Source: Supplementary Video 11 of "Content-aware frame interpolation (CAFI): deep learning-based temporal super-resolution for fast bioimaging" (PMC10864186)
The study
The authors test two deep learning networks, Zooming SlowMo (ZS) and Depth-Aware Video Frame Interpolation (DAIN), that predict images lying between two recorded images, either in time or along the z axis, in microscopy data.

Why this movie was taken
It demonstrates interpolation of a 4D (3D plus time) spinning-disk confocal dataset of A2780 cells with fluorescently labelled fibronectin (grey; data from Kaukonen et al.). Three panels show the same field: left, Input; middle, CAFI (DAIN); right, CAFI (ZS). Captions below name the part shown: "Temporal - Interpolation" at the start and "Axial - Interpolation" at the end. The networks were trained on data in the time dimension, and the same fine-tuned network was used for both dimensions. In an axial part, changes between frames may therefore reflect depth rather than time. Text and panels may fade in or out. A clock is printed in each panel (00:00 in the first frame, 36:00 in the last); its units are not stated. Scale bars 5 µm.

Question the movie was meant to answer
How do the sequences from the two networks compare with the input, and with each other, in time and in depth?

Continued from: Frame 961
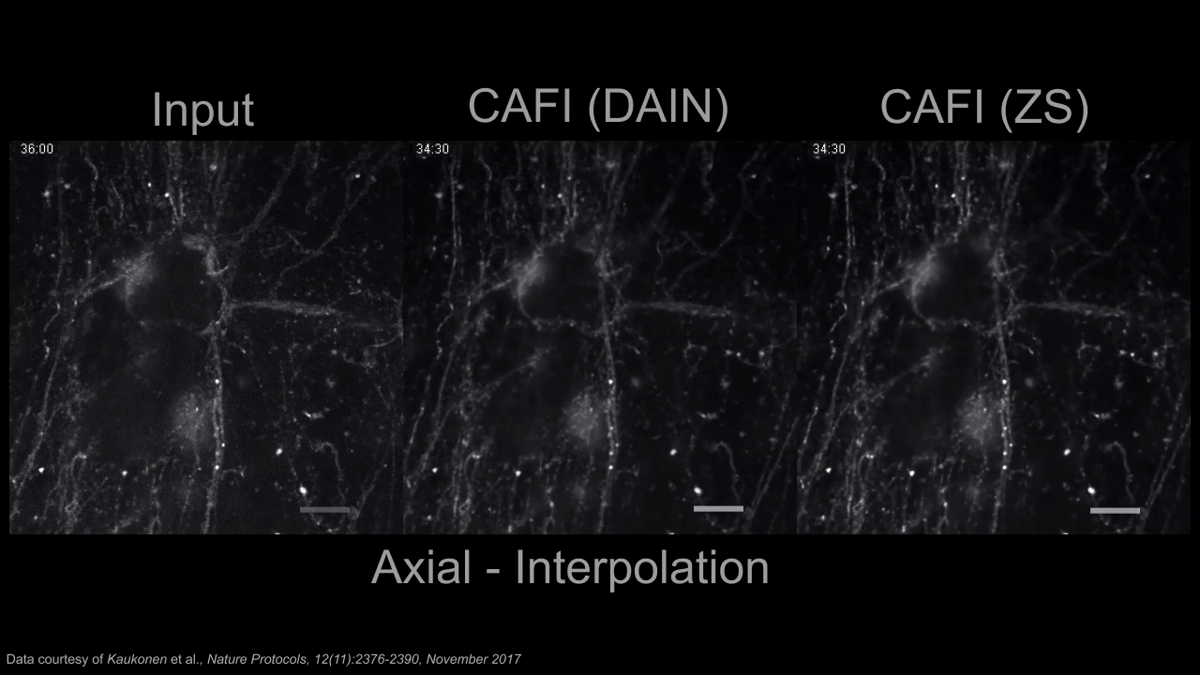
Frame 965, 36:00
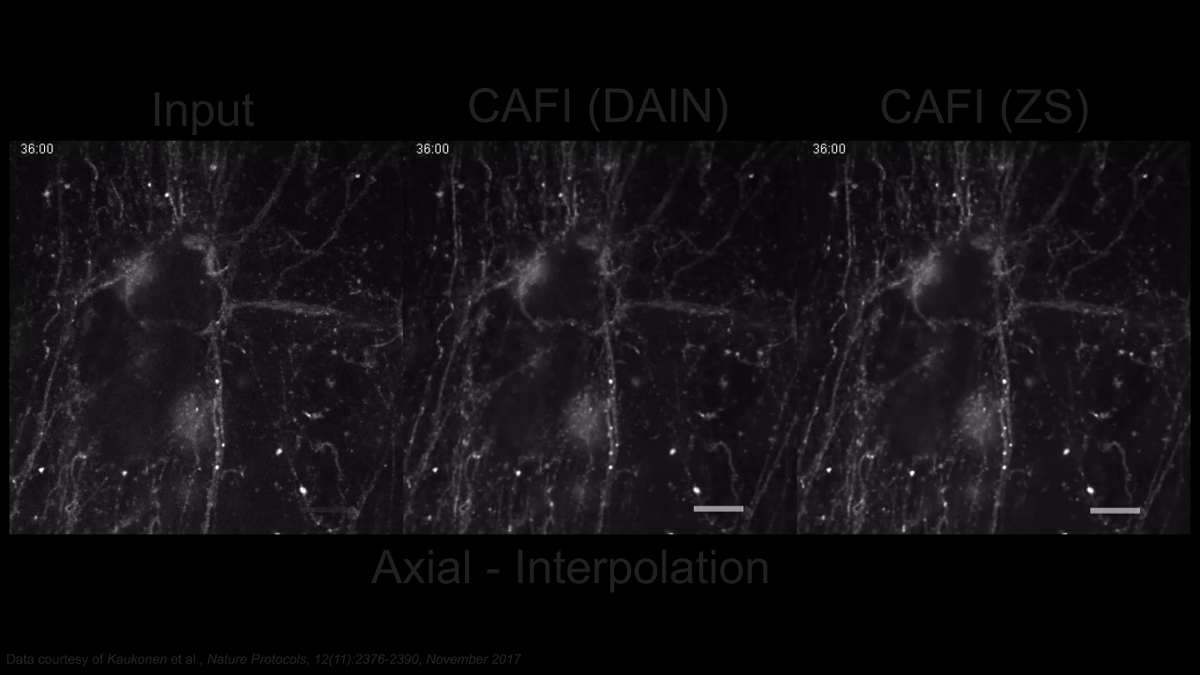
The presumed A2780 cell shows no resolvable further advance as both networks step from 34:30 to 36:00. The rounded fibronectin front, the arc behind it, the lateral cable and the flanking strand's beads all keep their places, so the matrix changes little over this last step, and the dimming is the fade-out.

All three panels are now at the same recorded time, yet both networks still show the interior oblique strand, weakly, while the input has only a vague haze. The networks' layer lies between the input's and the next one toward the fan, so the difference marks where the strand sits in depth and not fibronectin being released or degraded.

DAIN and ZS agree closely here, so both preserve the matrix geometry that marks the protrusion. Both lose the grain of recorded images in this layer, as expected since it is predicted in depth even at recorded times. With no recorded image of that layer beside them, this remains a comparison of plausibility, and the traction I infer was never measured.

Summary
Fibronectin, the only labelled molecule, forms a fibrillar matrix around a fibril-poor zone that is probably an A2780 cell; no membrane marker confirms this. In other work, A2780 cells expressing Rab25 move on cell-derived matrix by extending long pseudopods (PMC3507630), and integrins couple such fibrils to actomyosin, so protrusion can part, pull and bundle them.

The zone's border barely moves until about 04:30, and fibronectin at its tip is disturbed by 07:30–09:00. A fibril-free lobe then breaches the old border between about 12:00 and 24:00, leaving an arc of matrix behind. Loose lateral strands condense into a cable at about 18:00–24:00. The front narrows to a wedge, then becomes rounded and hooked, about 13 µm from where it began. The rear haze stays put, suggesting protrusion rather than movement of the whole cell. Replays and reversals show this same event, and their printed clocks can differ by one recorded step (3:00) for the same image.

The depth scan shows long parallel fibrils and a fan of short ones on one side, and thick transverse bundles on the other. The cell therefore probably lies between differently oriented layers. The input's stack, although labelled 33:00, is one recorded time earlier than the networks'. Comparing them shows the transverse bundle from one flank reaching the tip, and the tip advancing about 2 µm, within that step. Traction was never measured.

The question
The movie answers this partly. In time, both networks give plausible front and cable positions and agree closely with each other. Still matrix is well kept; both soften fibrils that move, ZS most where the front jumps furthest. In depth, both retain the main bundles and blend neighbouring layers plausibly. Both alternate between grainy recorded and smoother predicted planes, with ZS clearly smoother in the dim far layers. The link at the wedge's tip, absent from the input, is real matrix recorded one step later and not a network error. In the final replay the networks show a layer half a step from the input's, which explains the faint interior strand they alone carry.

No withheld images are shown here, so accuracy cannot be judged from this movie. In the companion Supplementary Video 6, of the same cell with every second image withheld, predictions correlate with the withheld images at about 0.85–0.88 (DAIN) and 0.83–0.86 (ZS), against 0.68–0.79 for the recorded input image shown beside them.

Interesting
First, the lateral cable condenses as the lobe widens, and the bundle from the other flank reaches the tip as the tip advances. Protrusion may gather existing fibronectin under tension; I am moderately confident of gathering, less so of tension. Laser-cutting the cable and measuring recoil, with and without myosin inhibition, would test this.

Second, fibronectin from the earlier border persists as an arc while the front passes beyond it, and in the last steps matrix near the front shifts through about one depth slice while the rear does not. The protrusion may pass above or below matrix and lift it without degrading it. I am fairly confident that the arc is old border, but not of the route. Membrane and fibronectin labelling in full 3D over time, with protease inhibition, would distinguish passage from degradation.

Third, the compact fibronectin body beside the front appears at different depths, and the rear haze contains curled bodies in one layer. These could be displaced matrix clumps or internalised fibronectin, which in A2780-Rab25 cells can accumulate in late endosomes and lysosomes (PMC3507630); confidence is low. Labelling endosomes and α5β1 integrin, then quenching extracellular fluorescence, would separate these.

